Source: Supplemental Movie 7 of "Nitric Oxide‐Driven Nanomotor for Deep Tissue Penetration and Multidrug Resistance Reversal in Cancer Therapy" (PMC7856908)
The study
The authors make nanoparticles from heparin and folic acid, load them with L-arginine and the anticancer drug doxorubicin (HFLA-DOX), and test how they behave with drug-resistant cancer cells, in tumour spheroids and in mice. L-arginine is meant as a fuel: nitric oxide synthase and reactive oxygen species in cells should turn it into nitric oxide. By electron microscopy the loaded particles average about 50 nm.

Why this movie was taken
It is part of a comparison of the particles in different cell environments; another movie uses macrophages. Here HFLA-DOX particles are with MCF-7/ADR cells (doxorubicin-resistant cancer line), filmed as a single panel with an optical microscope. No fluorescent marker is described for this movie. The dark red line drawn over the image is not labelled; it is most likely the software trace of a tracked particle, since the authors traced trajectories from such videos. The stated length is 30 s; no clock is printed. The supplement gives a 50 µm scale bar for the matching figure, but none is visible in the frames supplied.

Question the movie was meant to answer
Do HFLA-DOX particles change position in the MCF-7/ADR cell environment over 30 s, and if so, how?

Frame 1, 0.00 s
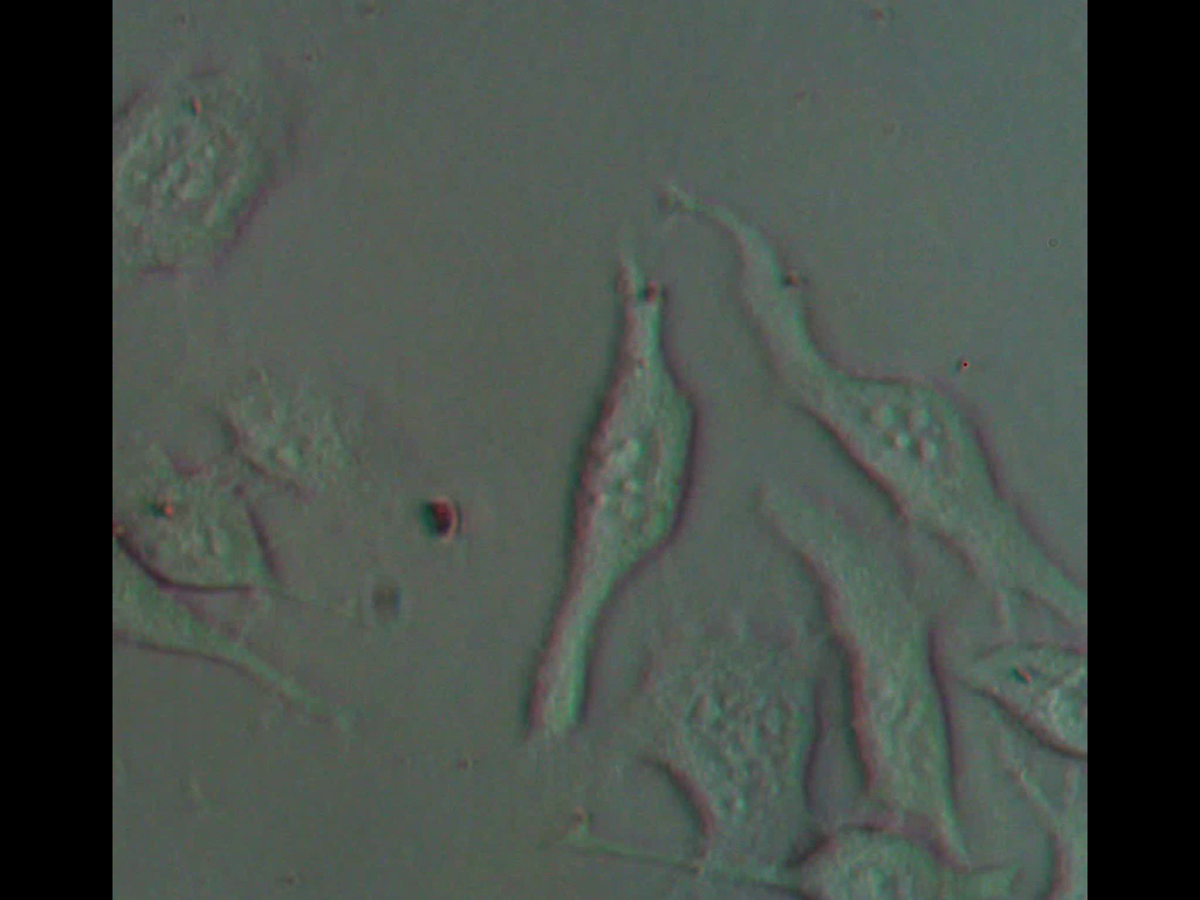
The system is a sparse layer of MCF-7/ADR cells, living and attached, sharing their medium with HFLA-DOX particles. In other work, this line resists doxorubicin largely by pumping it out through P-glycoprotein. The particles carry L-arginine, which the cells' nitric oxide synthase and reactive oxygen species should convert to nitric oxide and citrulline. If that reaction runs unevenly around a particle, or the reactants are more concentrated near a cell, it might bias the particle's movement. The movie asks whether a particle moves at all, and whether it goes beyond the jitter that water molecules give any small object.

At the start, the cells look healthy and well anchored. Several are stretched into spindles with thin processes gripping the substrate, others are spread flat, and none shows blebbing. The rounded bodies in the broad middle of the spindle cells are probably nucleoli or vesicles; nothing is labelled, so contrast comes from refraction alone.

The marked particle lies in open medium, a short distance off the flank of one spindle cell, not touching it. Its mark is still a point, so no path has been recorded yet. A single 50 nm particle would be hard to see this way, so this is probably a cluster, which would diffuse more slowly.

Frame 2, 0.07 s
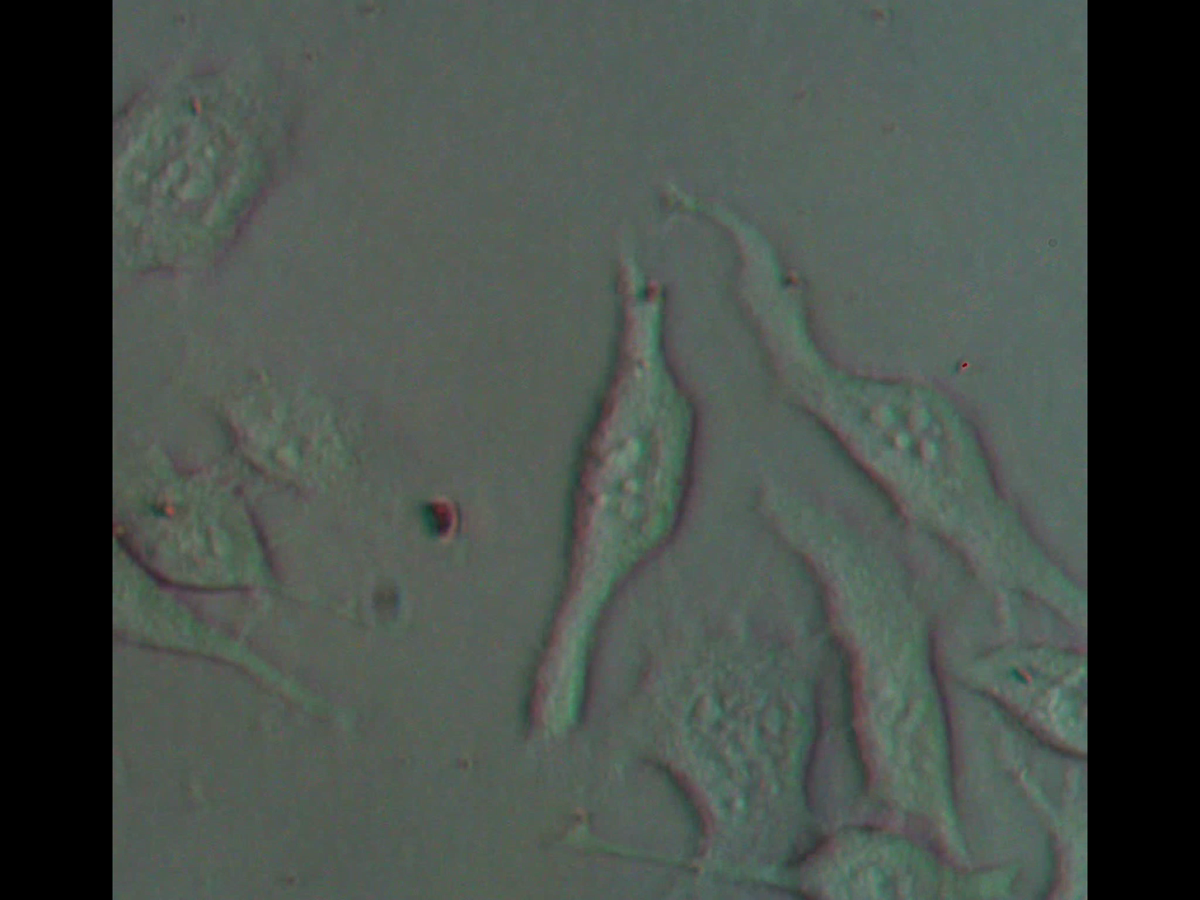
The particle has probably taken its first small step, of the size that collisions with water molecules alone would produce. Its trace has grown from a point into a short dash, no longer than about the width of the particle's own image, and the particle is still in open medium off the spindle cell's flank. The dash leans slightly toward that cell, but one step cannot separate attraction from chance, and tracking error could account for part of it.

In water at 37 °C, an object about half a micrometre to a micrometre across typically diffuses a few tenths of a micrometre in 0.07 s. So nothing here calls for propulsion by nitric oxide, though nothing rules it out. Directed motion would have to show as steps that keep adding up in one direction.

The cells hold their outlines and processes, as expected, since crawling and process remodelling take minutes. The neighbouring cell is therefore effectively a fixed landmark for judging the particle's path.

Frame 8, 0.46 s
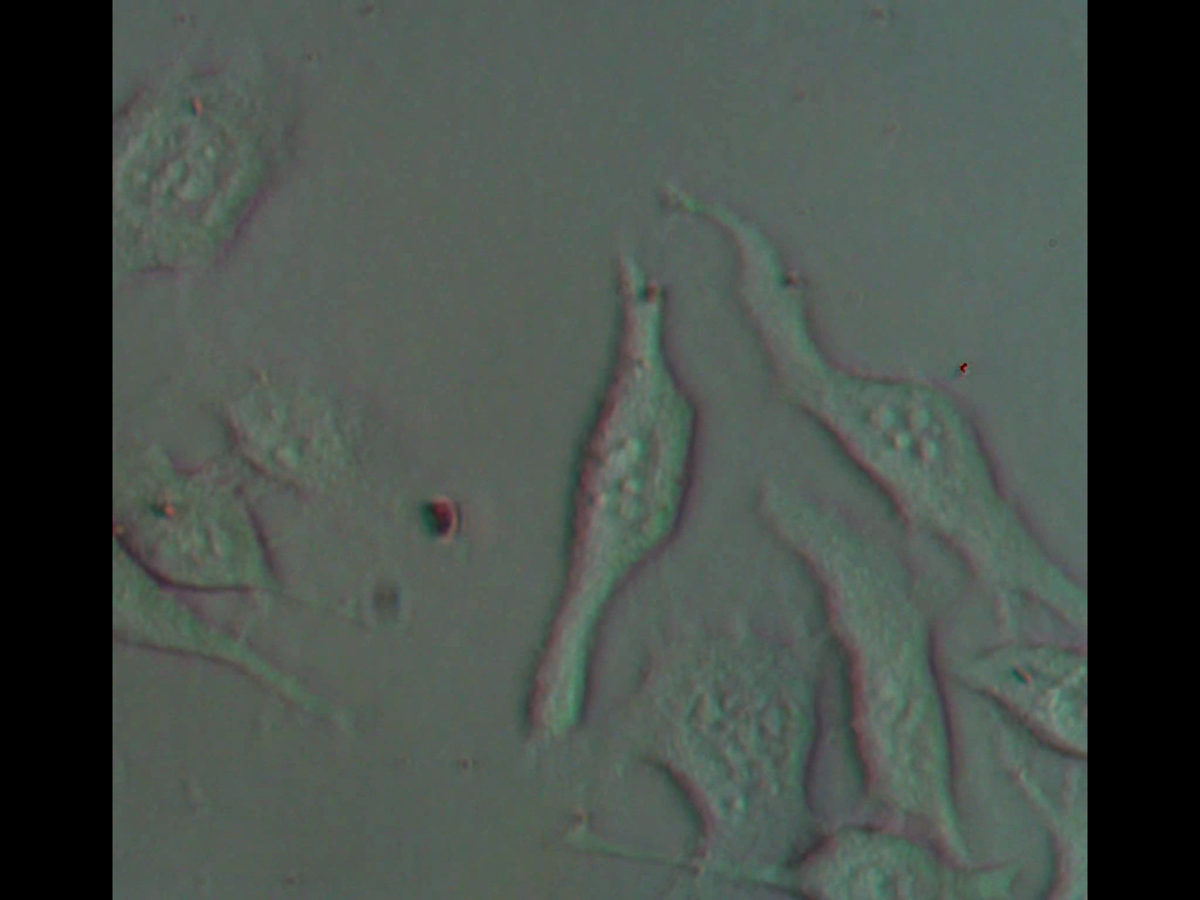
The particle is jittering in place rather than travelling. Its trace first lengthens slightly along the line of the first dash, then bends more directly toward the spindle cell at the end of the interval. The whole path still fits within roughly the width of the particle's own image, and the particle remains in open medium, clear of the cell.

Steady propulsion at the pace of the first step would have carried it six to seven times as far by now, whereas random steps would have spread only about two and a half times. The trace shows nothing like the former, so sustained drive at that pace is unlikely so far. Nitric oxide production could still add weak pushes if tumbling keeps changing their direction.

The small spread might also mean that the cluster is slowed by the nearby substrate or lightly stuck to it, or that tracking error inflated the first step. The MCF-7/ADR cells do not visibly change.

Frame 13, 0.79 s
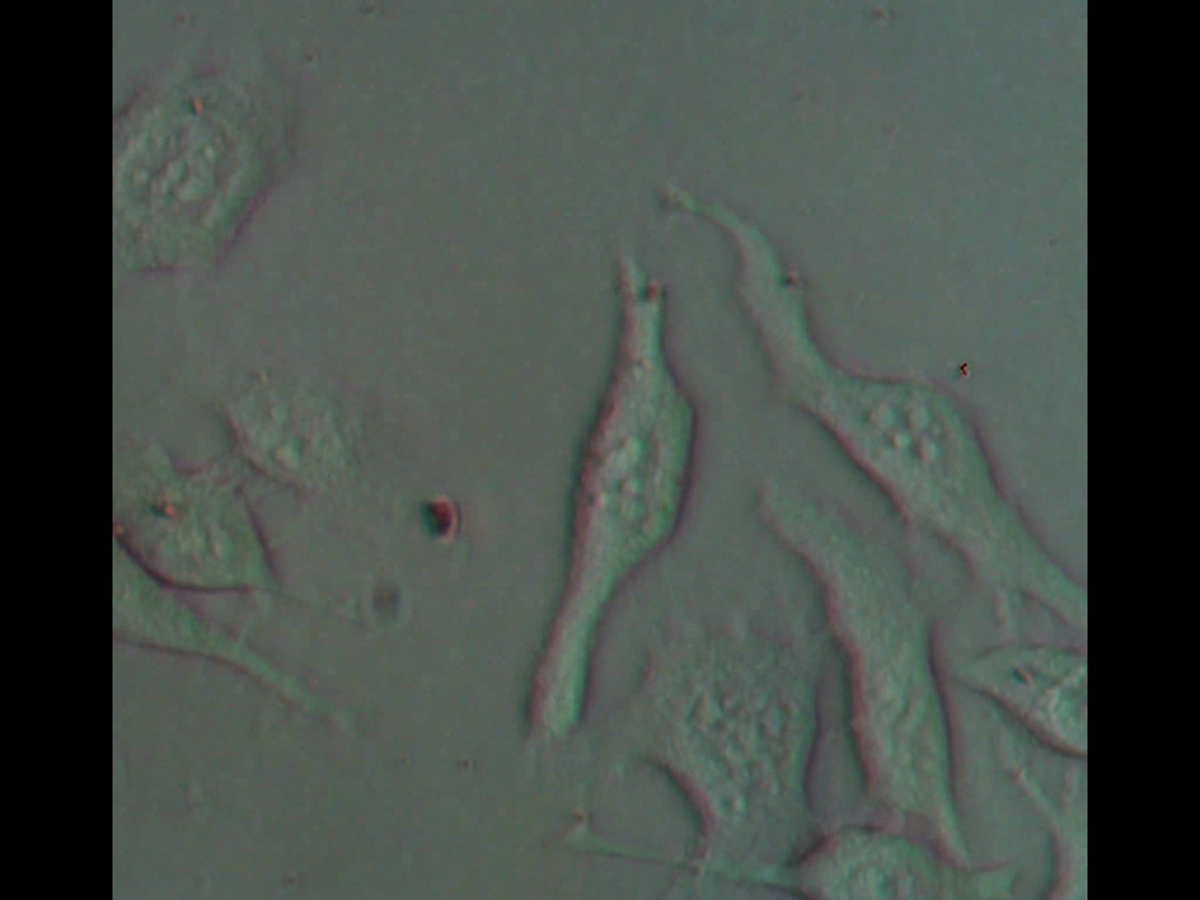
The particle has changed direction, as expected when random molecular collisions dominate its motion. Its trace now folds into an open hook: after the earlier leg toward the spindle cell, the new leg turns sharply and runs roughly along that cell's flank. The approach has therefore not been sustained, which weakens any hint of attraction, although one turn cannot exclude a weak pull.

The particle's own image appears to shift with the end of the trace, so this is probably real movement rather than tracking error alone, and firm sticking to the substrate looks less likely. If the cell body is 15 to 20 µm wide, a guess without a scale bar, the net displacement is about a micrometre, close to what free diffusion would give a micrometre-sized cluster in 0.8 s. Nitric oxide-driven pushes that reorient quickly could look the same.

The MCF-7/ADR cells show no clear change.

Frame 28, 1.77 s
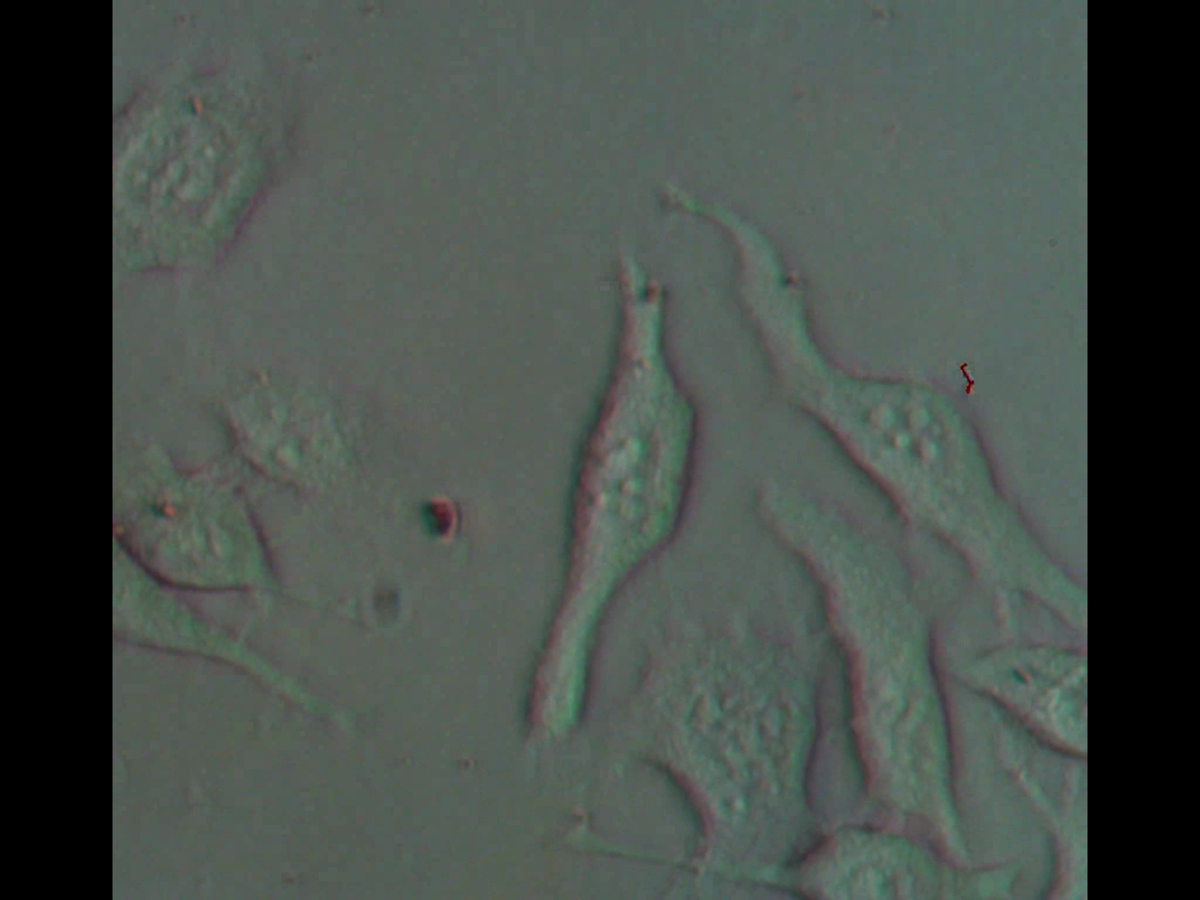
The particle has now left its starting neighbourhood. It kept going in the direction of its last turn for about half a second, beside the spindle cell's flank and angling slightly closer to it. It then slowed and bent toward the cell, without touching it.

On the same guessed cell width, its net displacement is roughly 3 to 4 µm. Free diffusion in 1.8 s would typically carry a cluster 0.5 to 1 µm across about 2 to 3 µm, so this is on the long side but within chance. The "jittering in place" of my earlier note therefore described only the first half second.

A short run followed by a turn is what nitric oxide-driven pushes interrupted by tumbling might produce, but random steps sometimes line up too, and a local current could also carry the particle. The MCF-7/ADR cells stay still, so neither cell crawling nor stage drift explains the path.

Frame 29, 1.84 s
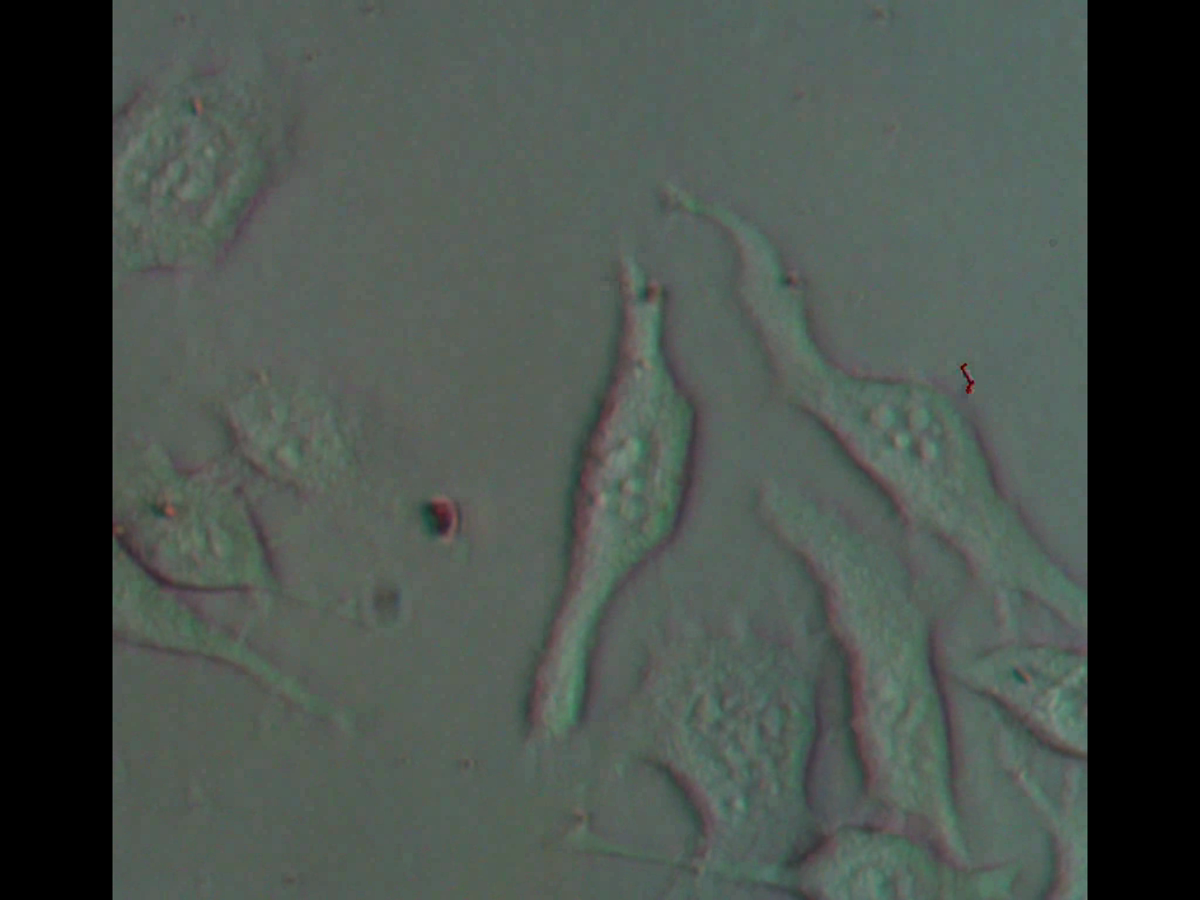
The particle barely moves in this single short step. The end of its trace thickens slightly beside the spindle cell, by less than the width of the particle's own image, and the particle is still in open medium short of the cell edge. A step this small is what water collisions would give in 0.07 s, and tracking error alone could produce much of it.

The step cannot show whether the earlier run along the flank has stopped. At the pace of that run, about 3 µm/s on the guessed scale, a steady current or a nitric oxide-driven push would add only about 0.2 µm here, too little to detect. A chance alignment of random steps, a lapsed push and a continuing current therefore all remain open.

The MCF-7/ADR cells keep their outlines and processes, so they show no response on this timescale.

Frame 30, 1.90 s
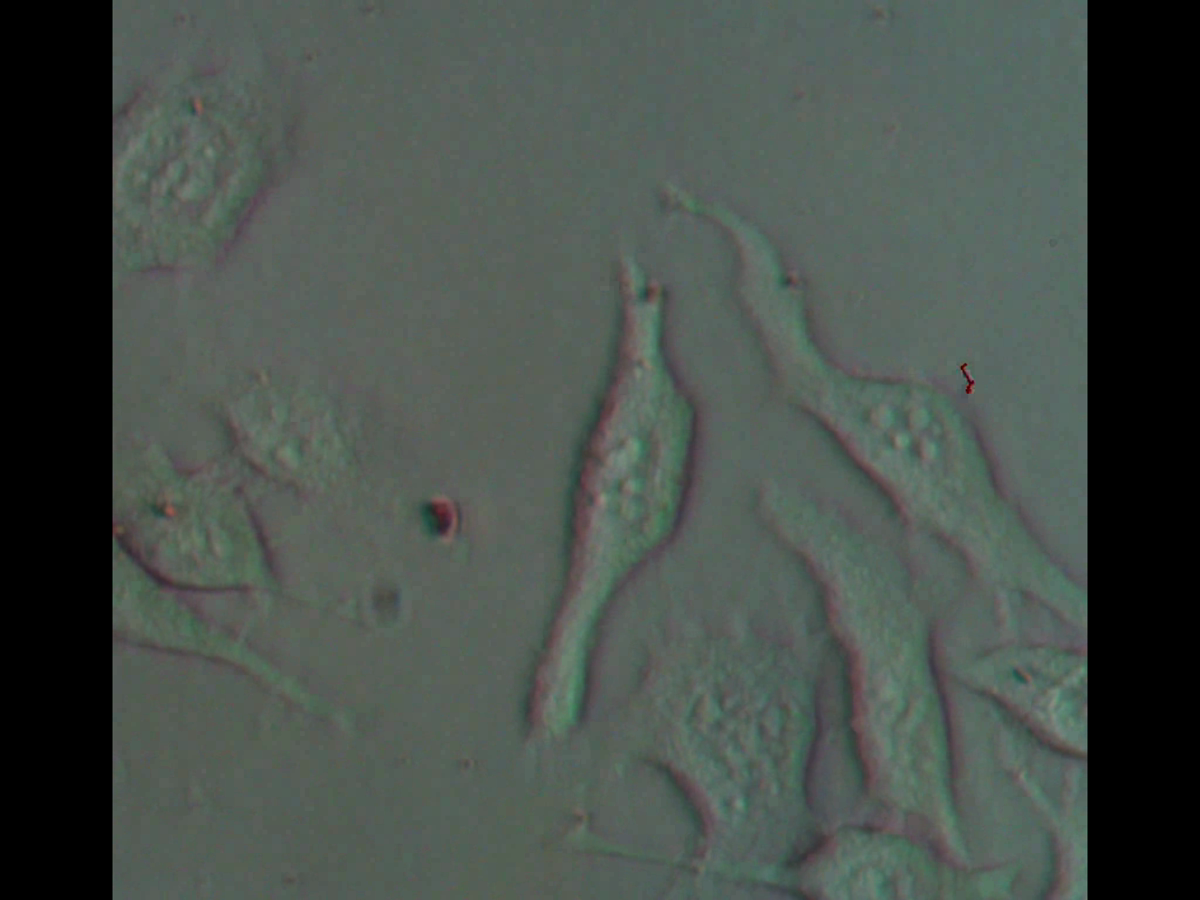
The particle makes no detectable move in this step: its trace ends in the same place, in open medium just short of the spindle cell's flank. A free cluster up to a micrometre across should still diffuse a few tenths of a micrometre in 0.06 s, but on the guessed cell width that is near the limit of what the trace can resolve. The compressed video also refreshes the particle's image only in steps, so a small move could appear late.

This stillness therefore shows neither that the particle has stuck to something nor that nitric oxide production has stopped. The MCF-7/ADR cells are unchanged, including the bodies inside the neighbouring cell.

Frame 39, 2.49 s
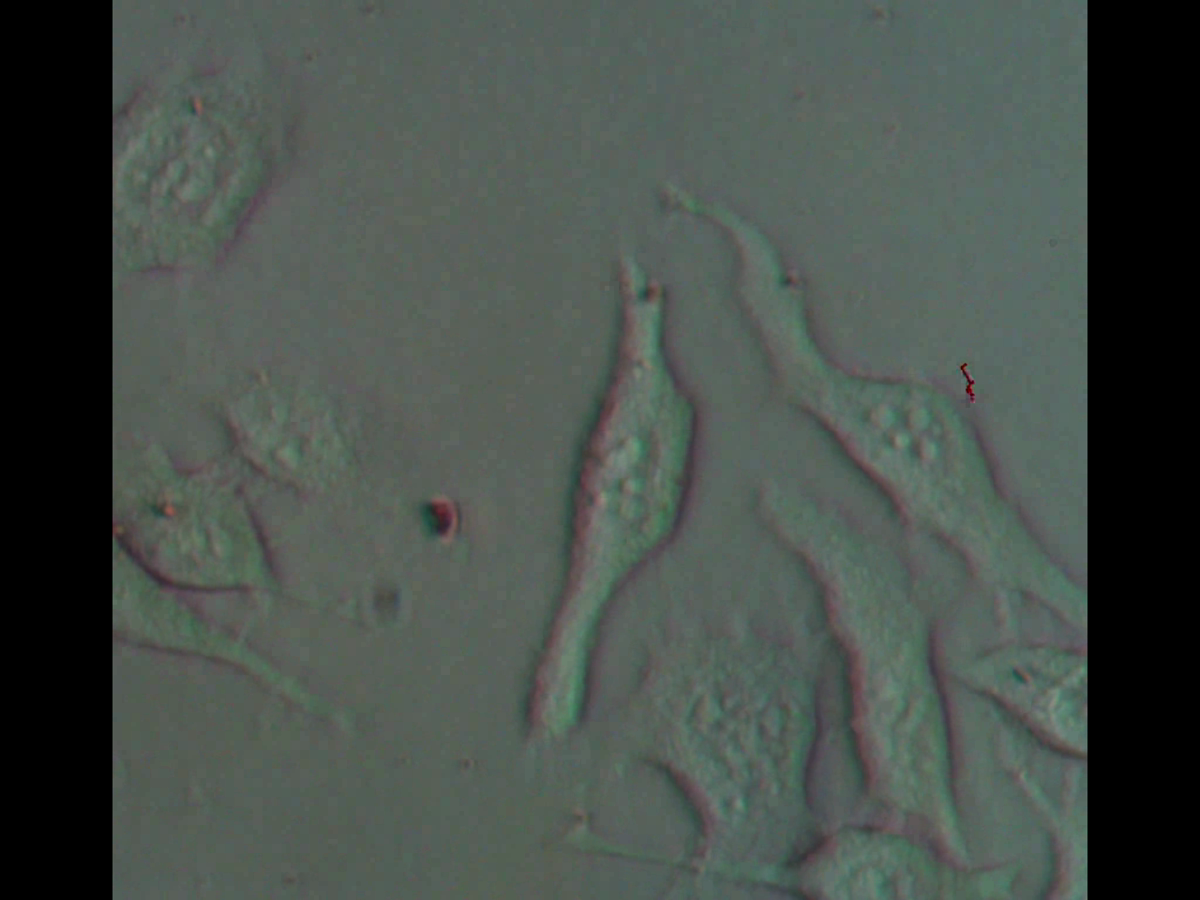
The particle is moving again, so its pause did not mean firm sticking. Its image has moved on by about 2.0 s, and the trace then fills in behind it. The particle has turned away from its short bend toward the spindle cell and heads obliquely along the flank. Because the flank slants across its course, the gap to the cell has become narrow. Contact cannot be judged at this resolution.

On the same guessed scale, it gained a little over 1 µm in 0.6 s, about what free diffusion gives a micrometre-sized cluster. Its net displacement is now about 5 µm, against a typical 2.5 to 3.5 µm for clusters 0.5 to 1 µm across. That is long but possible by chance.

Returning to the earlier heading keeps weak drift or intermittent nitric oxide-driven pushes plausible. The particle nears the cell by keeping its heading rather than by turning toward it, so there is no clear sign of attraction. The MCF-7/ADR cells remain unchanged.

